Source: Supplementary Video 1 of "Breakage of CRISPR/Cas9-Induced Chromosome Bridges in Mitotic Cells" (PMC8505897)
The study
The authors study chromosome bridges, chromatin threads joining the two separating chromosome sets, and ask when and how they are resolved. They combine fixed-cell staining for DNA-damage markers with live imaging in human cell lines.

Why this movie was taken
To follow MDC1, an early mediator of the cell response to DNA breaks, in living dividing cells. The cells are human osteosarcoma U2OS, with endogenous MDC1 knocked out, stably expressing GFP-MDC1 (green) and RFP-H2B (red, chromatin); overlap looks yellow. Bridges in these cells arise spontaneously, with no inducing treatment. Widefield fluorescence, 60x oil objective; five planes 2 µm apart were acquired every 3 min, for 42 min. The printed clock runs from 0 to 42 min. The first frame shows both channels and the last shows MDC1 only, so the time course probably replays with different channels (not stated). A white arrowhead was added by the authors. Scale bar 5 µm according to the supplement.

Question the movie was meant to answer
How does the MDC1 signal behave, in place and time, relative to the chromatin as the chromosomes separate, and what becomes of any bridge?

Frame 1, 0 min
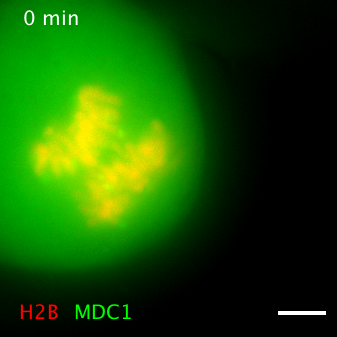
This U2OS cell is in mitosis, with its chromosomes condensed and at most starting to part. H2B marks the chromatin. MDC1 reads out DNA breaks: in other work, its BRCT domains bind γH2AX, the phosphorylated histone that forms around a break, and so concentrate MDC1 into foci. In mitosis MDC1 still binds breaks, although the later steps, RNF8 and 53BP1 recruitment, are largely blocked until exit (PMC6858307).

Normally, sister chromatids are freed by cohesin cleavage and topoisomerase II decatenation, then pulled apart cleanly. Entangled, under-replicated or dicentric DNA can instead stay stretched between the separating sets as a bridge. The movie asks whether MDC1 gathers on such DNA, and whether this happens before, during or after the bridge is resolved.

Here MDC1 fills the whole cell body, as expected once the nuclear envelope has broken down, and is modestly brighter over the chromosomes. A few faint puncta lie on or beside the chromatin, possibly pre-existing lesions, though blur from out-of-focus MDC1 makes them hard to judge. The chromosomes form two broad masses that still touch on either side of a small gap, rather than one straight plate. This suggests sister sets at the very start of anaphase, but late prometaphase or a tilted plate could look similar without a spindle marker. No bridge can be told from ordinary arms yet.

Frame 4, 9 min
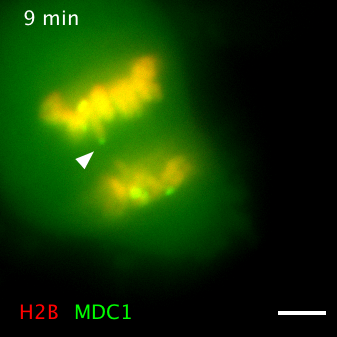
The cell goes through anaphase, and a chromatin bridge probably breaks early in it, with MDC1 then marking an exposed end. Two chromosome sets are apart by 3 min, so the division is bipolar and the paired masses at 0 min were sisters just starting to part.

At 3 min thin H2B-positive strands from both sets reach toward each other and almost meet. By 6 min that link is gone, leaving a slender chromatin arm on one set, with a faint MDC1 dot at its tip, and a fainter, unmarked projection opposite; by 9 min the dot is sharper. No MDC1 focus stood out on the strands earlier, so recruitment seems to follow separation, within the 3-min sampling. Spindle pulling could snap the DNA, before any furrow is evident here. However, a trailing arm with an older lesion, or a histone-poor thread that H2B misses, remains possible.

MDC1 foci elsewhere on both sets, away from the bridge, suggest additional lesions, though falling diffuse signal also makes foci clearer.

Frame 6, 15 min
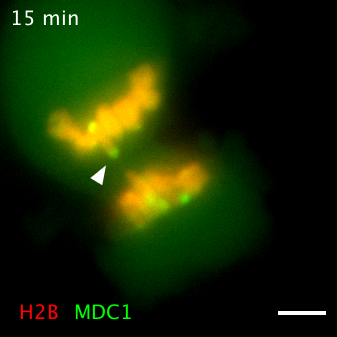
The cell now begins cytokinesis, with the damaged arm already free. The furrow is evident at 12 min and by 15 min has pinched the cytoplasm into two bodies around a narrow neck. The H2B link was lost by 6 min, so the furrow did not sever it; this favours spindle pulling or enzymatic resolution, although a histone-poor thread could still cross the neck.

The arm keeps its length while its chromosome set compacts and becomes smoother around it, so any elastic snap-back was over before this interval. MDC1 stays at its tip and the focus enlarges even as diffuse MDC1 dims, suggesting continued recruitment, probably as γH2AX spreads from the end. The opposite set has a small projection facing the arm but no clear MDC1 focus, so the marking looks one-sided, perhaps because its partner end is out of focus.

MDC1 also stands out over both whole chromosome sets as the cytoplasmic pool dims. This suggests broad binding to chromatin, because the coat follows the condensed chromosomes rather than filling a nucleus. Elsewhere some foci stay compact, but the largest in the sister set blurs into a patch, so lesions do not all behave alike.

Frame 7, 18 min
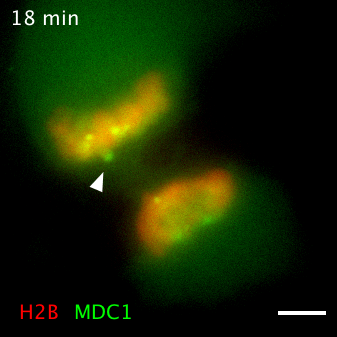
The cell moves into telophase, with the broken arm drawn almost fully back into its chromosome set. Its H2B stalk is now barely visible and the MDC1 focus sits just off the set's edge. The focus no longer grows clearly, so recruitment there may be levelling off.

The opposite set now carries a small MDC1 focus on the side facing its sister, close to where its projection was at 15 min. This could be the bridge's other end, so my one-sided reading may be wrong, although a lesion coming into focus would look the same.

That set has rounded into a smooth, hollow-centred mass and moved farther away, probably through spindle elongation and daughter-cell separation. H2B is dimmer and its outlines softer, consistent with early decondensation, though focus or bleaching could contribute. Envelope reassembly is expected around now, but MDC1 still shows no clear nuclear enrichment. No H2B-positive thread spans the gap.

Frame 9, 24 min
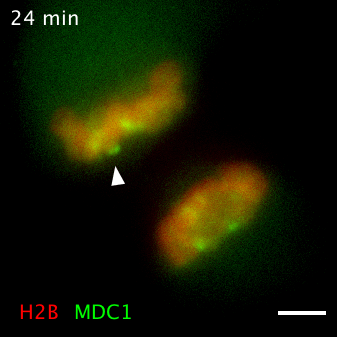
Both daughters now appear to be rebuilding their nuclei, with the damaged end held against its own chromosome set. The arm's MDC1 focus, just off the edge at 18 min, touches it by 24 min and looks slightly elongated, but moves in only a little, so most of the retraction is over. Whether the new envelope will enclose this end or leave it outside, as a micronucleus, cannot yet be told.

Both sets broaden and their H2B softens, supporting decondensation. Diffuse MDC1 falls more in the cytoplasm than over chromatin, most clearly in the daughter farther from the arm. This is the first hint of nuclear import, since bleaching alone should dim both, though focus or cell flattening could contribute.

In that daughter, the sister-facing focus spreads into a vague patch, weakening my suggestion that it is the bridge's other end, whereas two foci on the far side persist and sharpen. Some lesions therefore stay marked into mitotic exit, with no general clearance of MDC1.

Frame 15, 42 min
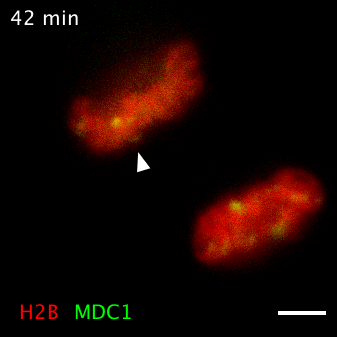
Both daughters complete mitotic exit with the damaged end kept at the nuclear rim. No separate H2B body appears beside it, so there is no sign of a micronucleus, though envelope closure cannot be seen. MDC1 at this end holds until about 33 min, then fades to a trace by 42 min. A focus deeper in the same nucleus stays bright, so bleaching alone does not explain the loss; MDC1 release, possibly with repair, or drift out of focus could.

Cytoplasmic MDC1 almost disappears, later in the daughter with the arm, while some stays over chromatin. That fits import, but nuclear MDC1 also falls, so bleaching or protein loss must contribute.

In the other daughter, the nucleus barely enlarges, but small additional foci emerge from 30 to 33 min, perhaps lesions unmasked by decondensation and lower background. Its sister-facing focus is compact again from 27 min, correcting my reading that it dispersed and leaving open that it is the bridge's other end.

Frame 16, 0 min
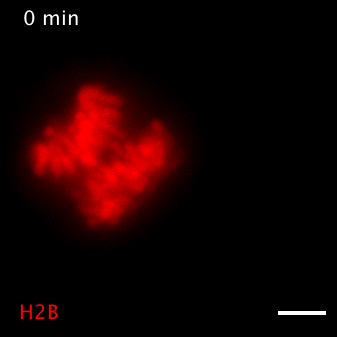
The cell has not reversed its division. The movie starts again from the same 0 min, now with H2B alone, so only the chromatin can be judged and MDC1 cannot.

Without the MDC1 haze, the chromatin resolves into two broad masses flanking the dim gap. Finger-like chromosome arms extend from one mass, many on the side facing its sister. This supports very early anaphase, when cohesin has probably been cleaved and spindle pulling on the kinetochores leaves the arms trailing, although an unevenly tilted late-prometaphase plate is not excluded by this frame alone.

The masses still touch beside the gap, and faint H2B signal lies across part of it. Some of this is probably normal arms not yet drawn apart, and some is out-of-focus chromatin. The entangled DNA behind the 3 min strands may already be there, but it cannot be told from ordinary trailing arms until the sets move apart.

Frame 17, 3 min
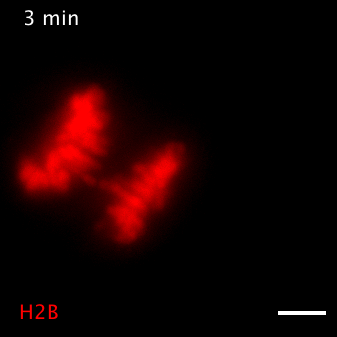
The cell pulls its sister chromatids fully into two sets, leaving one pair of strands lagging between them. In 3 min the masses that touched become two roughly parallel plates, several micrometres farther apart. Most arms now form short fringes facing the midzone, as expected when kinetochores lead and arms trail. This supports my reading of 0 min as the start of anaphase.

The two lagging strands lie almost in line and taper toward each other, suggesting that they are sister arms still linked, or only just freed, at their ends. One is a thin tip from one set; the other is longer and widens into its own set. The H2B gap between them is well under a micrometre, so the link may already be cut, or a stretched, histone-poor thread may still cross it. The break I placed by 6 min could therefore predate 3 min, and ordinary long arms parting last remain possible.

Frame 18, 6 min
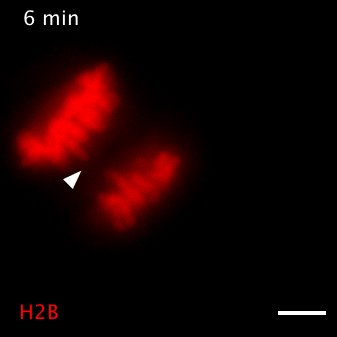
The cell frees the two linked strands, and both ends now shorten, which argues against any thread still holding them under tension. The chromosome sets separate only about another micrometre, yet the gap between the strand tips widens from about half a micrometre to over 2 µm. The longer strand now stands out about half as far from its own plate, and its partner is a short, tapered arm, the one the authors' arrowhead marks. Elastic recoil after loss of tension could do this, as could anaphase compaction and trailing arms catching up. The dimmer second set suggests some defocus, so a tip may be missed, and a slack, histone-poor thread cannot be excluded.

This supports a link parted at or before 6 min, without distinguishing breakage from enzymatic decatenation. H2B shows a stub on each set, so the chromatin is two-sided even if MDC1 marks one end.

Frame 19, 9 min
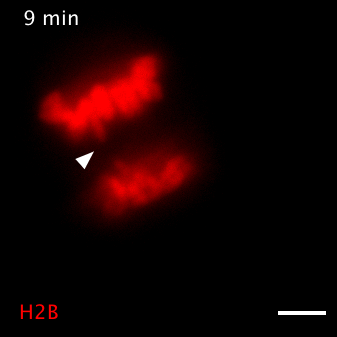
The cell holds its freed arms at nearly constant length while the rest of each chromosome set compacts. The stub by the arrowhead still projects about 2 µm, and stands out more because its set has narrowed into a tighter, lobed plate, consistent with arms catching up with their kinetochores and late-anaphase compaction. The gap to the fainter projection opposite stays near 2.5 µm, so the quick shortening seen at 6 min has paused. Any elastic recoil of the freed ends therefore seems to be finished by 6 min.

The whole division figure turns by about 20°, probably by spindle or cell rotation, and the stub turns with its set. The sets do not move farther apart in projection, though tilt could hide elongation. The stub still points roughly at its counterpart, so a histone-poor thread remains possible. MDC1 sharpened at this tip over the same interval, so its accumulation did not require further visible stretching of the chromatin.

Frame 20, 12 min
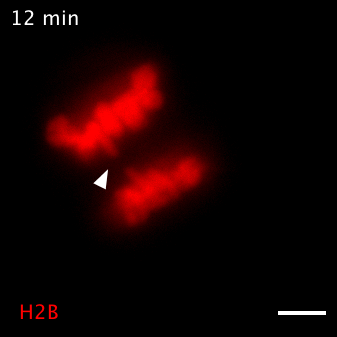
The cell starts to furrow while its freed arms stay unstretched, which fits a link resolved before cytokinesis. The furrow reported at 12 min is forming, yet the stub by the arrowhead keeps its length of roughly 2 µm, and the gap to the projection opposite is near 2 µm. The sets remain about 9 µm apart in projection, so there is little sign of further spindle elongation, unless tilt hides it. The division figure turns back by roughly 10°, undoing about half of the turn seen by 9 min, so it is rocking rather than rotating steadily. The two projections still face each other. That suits paired sister arms, but a slack, histone-poor thread could look the same.

The second set becomes brighter and more solid, probably through compaction together with movement into better focus. Its short, tapered projection persists, supporting a chromatin end on each side. Better focus here slightly weakens my suggestion that MDC1 at 15 min looked one-sided because the partner end was out of focus; that end may simply recruit less.

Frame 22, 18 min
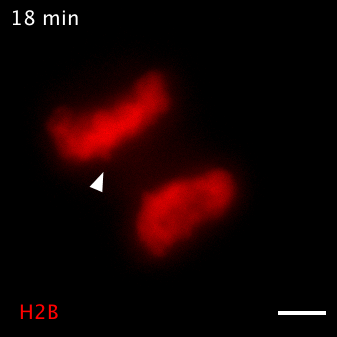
The cell enters telophase and draws both freed arms into their chromosome sets as the daughters move apart. Until 15 min the arms barely shorten, the tip-to-tip gap stays near 2 µm, and the chromatin tightens to its most compact state. By 18 min the sets are about 2–3 µm farther apart and the gap is near 5 µm, yet the stub by the arrowhead is a low nub and its partner a small corner. A taut thread should have drawn them out, so any remaining link is slack or very weak.

Both sets lose their lobes, and the second broadens around a paler centre, so the arms are probably absorbed as chromosomes coalesce into one nuclear mass. In other work, Ki-67 promotes chromosome clustering at mitotic exit in human cells (PMC8786303), and BAF cross-bridges chromosomes as animal nuclei reassemble (PMC11835388). Dimmer, softer H2B suggests early decondensation, though defocus could contribute.

The shortening follows peak compaction, so coalescence fits better than compaction alone.

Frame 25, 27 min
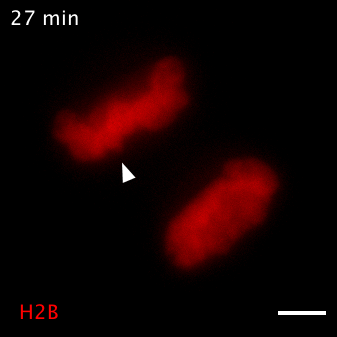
The cell continues telophase, and both daughter nuclei expand, the one opposite the arrowhead somewhat more. That nucleus grows about 2 µm longer and 30% larger in outline, and its paler centre fills in, consistent with decondensation. The arm-bearing nucleus stays bent and lobed, but its H2B also dims and softens and it gains about 1.6 µm in length and a fifth in area. The lead of the opposite nucleus accompanies the earlier loss of cytoplasmic MDC1 in the same daughter, which suggests it is slightly ahead in mitotic exit, although different tilts of two flattened nuclei could produce the same asymmetry.

The partner projection has merged into a smooth edge by 21 min, while the marked stub remains a low shoulder. MDC1 persisted there, so absorbing the arm into the chromatin mass did not itself end the damage signal.

The nuclei move another 2–3 µm apart, more slowly toward the end, probably as the daughters respread. Neither nucleus is drawn out toward the other, further evidence against a load-bearing thread.

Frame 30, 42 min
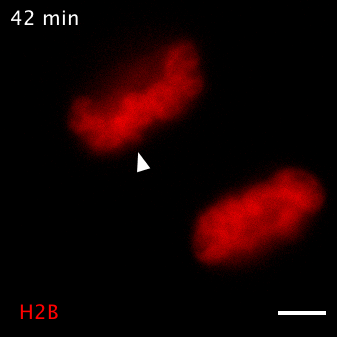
The daughters finish this stage of mitotic exit as two separate nuclei, with no H2B-positive thread or separate chromatin fragment visible, which supports resolution without a micronucleus. The arm by the arrowhead leaves only a slight shoulder, so its chromatin is now almost indistinguishable from the nuclear rim.

The nuclei move about another 2–3 µm apart and the one opposite turns roughly 15°, probably as the daughters respread. Neither enlarges much. H2B-poor patches become clearer inside the one opposite, perhaps nucleoli re-forming as chromatin reorganises. The arm-bearing nucleus stays bent, its concave side facing away from its sister, as is common where telophase chromatin curves around a spindle pole.

H2B dips at 30 min, then recovers and looks sharper. Whole-nucleus defocus is thus a poor explanation for the MDC1 loss at the arm after 33 min; release, GFP bleaching or local drift remain.

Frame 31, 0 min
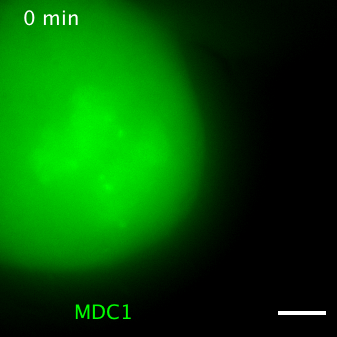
The cell has not reversed its division: the movie returns to the same 0 min, now with MDC1 alone, just as the sister sets begin to part. MDC1 is everywhere in the rounded cell, but is modestly brighter in the same cross-shaped pattern as the chromosomes, with the gap at its centre dimmer. A freely diffusing protein should not trace condensed chromatin this way, so part of the pool probably binds chromosomes broadly. In other work in U2OS cells, MDC1's repeat region can hold it on chromatin without γH2AX (PMC6858307). Spectral bleed-through from H2B may add a little, but is unlikely to explain the coat, because in the 42 min merged frame nuclei with strong H2B gave almost no MDC1-channel signal.

About five small foci rise above this layer, including some on either side of the gap, so probable lesions are already marked before the sets are visibly apart. None can be assigned to the future arm tip, but this weakens my 9 min inference that MDC1 arrives there only after separation; an older focus carried along remains possible.

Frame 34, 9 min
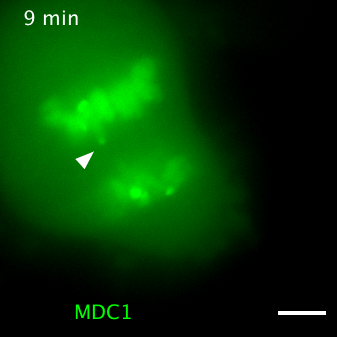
The cell gathers MDC1 at the freed arm tip after the sisters part, while MDC1 also coats both chromosome sets. At 3 min a faint MDC1 band, without a distinct focus, seems to run along the strand between them. The marked arm has only a weak tip dot at 6 min, but a compact one by 9 min. A separate focus near the arm's base is present at 3 min and apparently remains at 6 min, so it is probably not the source of the tip dot. This strengthens recruitment after the link parted, although haze could have hidden a weak earlier focus.

Cytoplasmic MDC1 falls by a third to a half while chromatin in the arm-bearing set stays nearly as bright, so the coat's excess over the cytoplasm there roughly doubles. Bleaching alone should dim both; falling Cdk1 activity may favour binding, with compaction and focus contributing.

The brightest foci, on both sets, lie on the pole-facing sides, so they are probably lesions unrelated to this arm.

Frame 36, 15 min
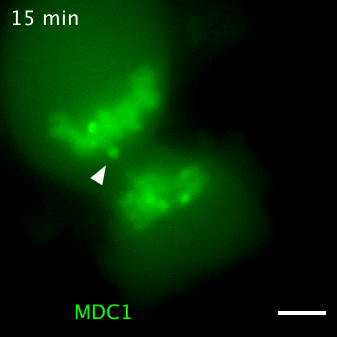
The cell keeps adding MDC1 at the freed arm tip as it furrows, so the response grows after the link has parted. The tip focus roughly doubles in width, from a dot of about 0.6 µm to about 1 µm, while cytoplasmic MDC1 dims and the chromatin coat of that set does not brighten. This fits γH2AX spreading along chromatin next to a break, although the tip is only about as bright as the coated set, so the arm end rounding up or shifting focus could contribute. The facing arm of the sister set gains no clear focus, even as that set's coat becomes more distinct, so the marking still looks one-sided.

The other lesions do not behave alike. In the sister set, the largest pole-facing focus fades into a diffuse patch by 15 min while its compact neighbour persists, perhaps through release or drift out of plane.

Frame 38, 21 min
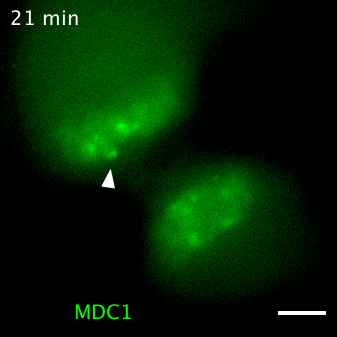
The cell reaches telophase with its broad MDC1 coat dimmer but still in place, and with MDC1 kept at discrete lesions. Between 15 and 18 min the coat's excess over nearby cytoplasm falls by less than a fifth, while H2B dims by almost a quarter. Softening chromatin or a focus change therefore fits better than selective release of MDC1. The tip focus persists but stops growing, and by 21 min is elongated and borders the set, so the damaged end is drawn in while still marked.

In the sister set, one small focus faces the arm at 18 min, just inside the corner where the partner arm is being absorbed. By 21 min a loose cluster lies there, with one focus within about half a micrometre of the same place in the nucleus. This could be the bridge's other end, marked late, or lesions emerging from dimming haze or coming into focus. MDC1 now fills this set's oval nucleus above a darker cytoplasm, possibly early import.

Its two pole-facing foci keep roughly 4 µm spacing, so the patch I described as fading at 15 min was probably blurred rather than released.

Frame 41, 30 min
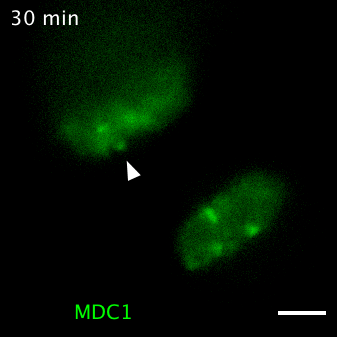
Both daughters move further out of mitosis and shift MDC1 toward their nuclei, but at different rates. In the sister daughter, cytoplasmic MDC1 is nearly gone by 27 min and the nucleus gains a sharp MDC1 outline, which strengthens import through a re-formed envelope. The arm-bearing daughter still has cytoplasmic haze at 30 min. Nuclear MDC1 also dims, so bleaching or protein loss probably contributes.

The damaged arm end remains a small knob at the nuclear rim. Its total brightness falls with the haze around it, but its excess above that haze is steady, so MDC1 is still held at the lesion. Farther inside this nucleus, one brighter focus blurs into a patch, through release or defocus, while another sharpens by 30 min.

In the sister nucleus, the arm-facing cluster becomes one bright, elongated focus by 27–30 min, while the two pole-facing foci keep their spacing. Its brightening against general dimming suggests clustering or new recruitment, although better focus is possible; whether it is the bridge's other end remains open.

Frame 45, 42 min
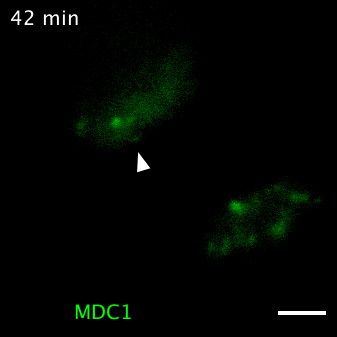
The daughters finish this stage of mitotic exit with MDC1 still held at some lesions but almost lost from the freed arm end. The arm's knob is still distinct at 33 min, fades by 36 min, and is only a faint edge trace by 42 min. A deeper focus in the same nucleus sharpens by 33 min and outlasts the dimming, so bleaching alone cannot explain the arm's loss; MDC1 release or local drift could. Fading does not prove repair.

Diffuse MDC1 drops in both nuclei, most noticeably from 33 to 36 min, while cytoplasmic MDC1 also disappears from the arm-bearing daughter. Import may continue, but bleaching or protein loss must outweigh it.

In the sister nucleus, the arm-facing focus stays bright and becomes rounder. One pole-facing focus gives way to a row of smaller ones by 36 min, so the stable pair I described does not last. Decondensation probably spreads or unmasks these sites. In other cells, such MDC1 sites can recruit 53BP1 in G1. No MDC1-marked thread joins the nuclei.

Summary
MDC1 reports DNA breaks by binding γH2AX, while H2B shows the chromatin. At 0 min the cell is probably just entering anaphase, with MDC1 throughout the cell, modestly enriched on chromosomes and already at a few foci. By 3 min the sister sets are apart except for two aligned strands that almost meet. By 6 min the strands have shortened and parted by over 2 µm. One tip gains a weak MDC1 dot at 6 min, compact by 9 min and larger by 15 min. The furrow is evident at 12 min, when the freed arms are no longer stretching; the marked arm keeps its length from 6 to 15 min. As the daughters separate, both arms are absorbed into their chromosome masses, mostly between 15 and 21 min, probably by coalescence. MDC1 also coats both sets, and this coat dims gradually rather than leaving abruptly. Cytoplasmic MDC1 then disappears, first in the daughter without the marked arm, consistent with nuclear import. The arm's focus holds above its surroundings until about 33 min and is a trace by 42 min, while other foci persist. The daughters end as two nuclei without a visible micronucleus.

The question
The movie answers this partly. MDC1 forms no distinct focus on the nearly meeting strands at 3 min, then gathers at one freed tip between 6 and 15 min, so its accumulation appears to follow resolution. A focus as bright as the tip at 9 min would have been visible on the strands at 3 min, but one as weak as at 6 min might not. The H2B frames at 3 and 6 min place parting before the furrow evident at 12 min, arguing against cutting by cytokinesis. The arm is absorbed by 18–21 min, and its MDC1 signal is almost lost by 42 min. However, no continuous bridge is clearly resolved, 3-min sampling could hide the order, and a histone-poor thread may persist. Breakage, enzymatic resolution and an older lesion cannot be separated, nor does fading prove repair. This is one cell.

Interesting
MDC1 marks one arm tip promptly, while the facing arm gains no clear focus by 15 min. From 18 min a focus sits near where that arm was absorbed, and MDC1 stays at about the same place in the sister nucleus to 42 min, so the second end may be marked late. The ends may differ in structure or checkpoint signalling, one may have been out of focus, or this may be another lesion. Confidence is low to moderate. Faster volumetric imaging, with γH2AX and PICH staining of matched cells, would test this.

MDC1 coats anaphase chromosomes broadly, and on the arm-bearing set its excess over the cytoplasm roughly doubles by 9 min, then declines slowly with the softening chromatin. Falling Cdk1 activity might promote damage-independent binding, which MDC1's repeat region can support in other U2OS cells (PMC6858307). I am fairly sure of the pattern, but not its cause. Repeat-region and BRCT mutants, bleed-through controls and FRAP would separate the explanations.

The arm-bearing daughter loses cytoplasmic MDC1 later, and its nucleus enlarges less, mainly because the sister set broadens sharply between 15 and 18 min. The damaged arm might delay nuclear rebuilding, but tilt or chance asymmetry could explain this. Confidence in a causal link is low. An inert NLS reporter and an envelope marker, compared across many divisions with and without bridges, would test it.

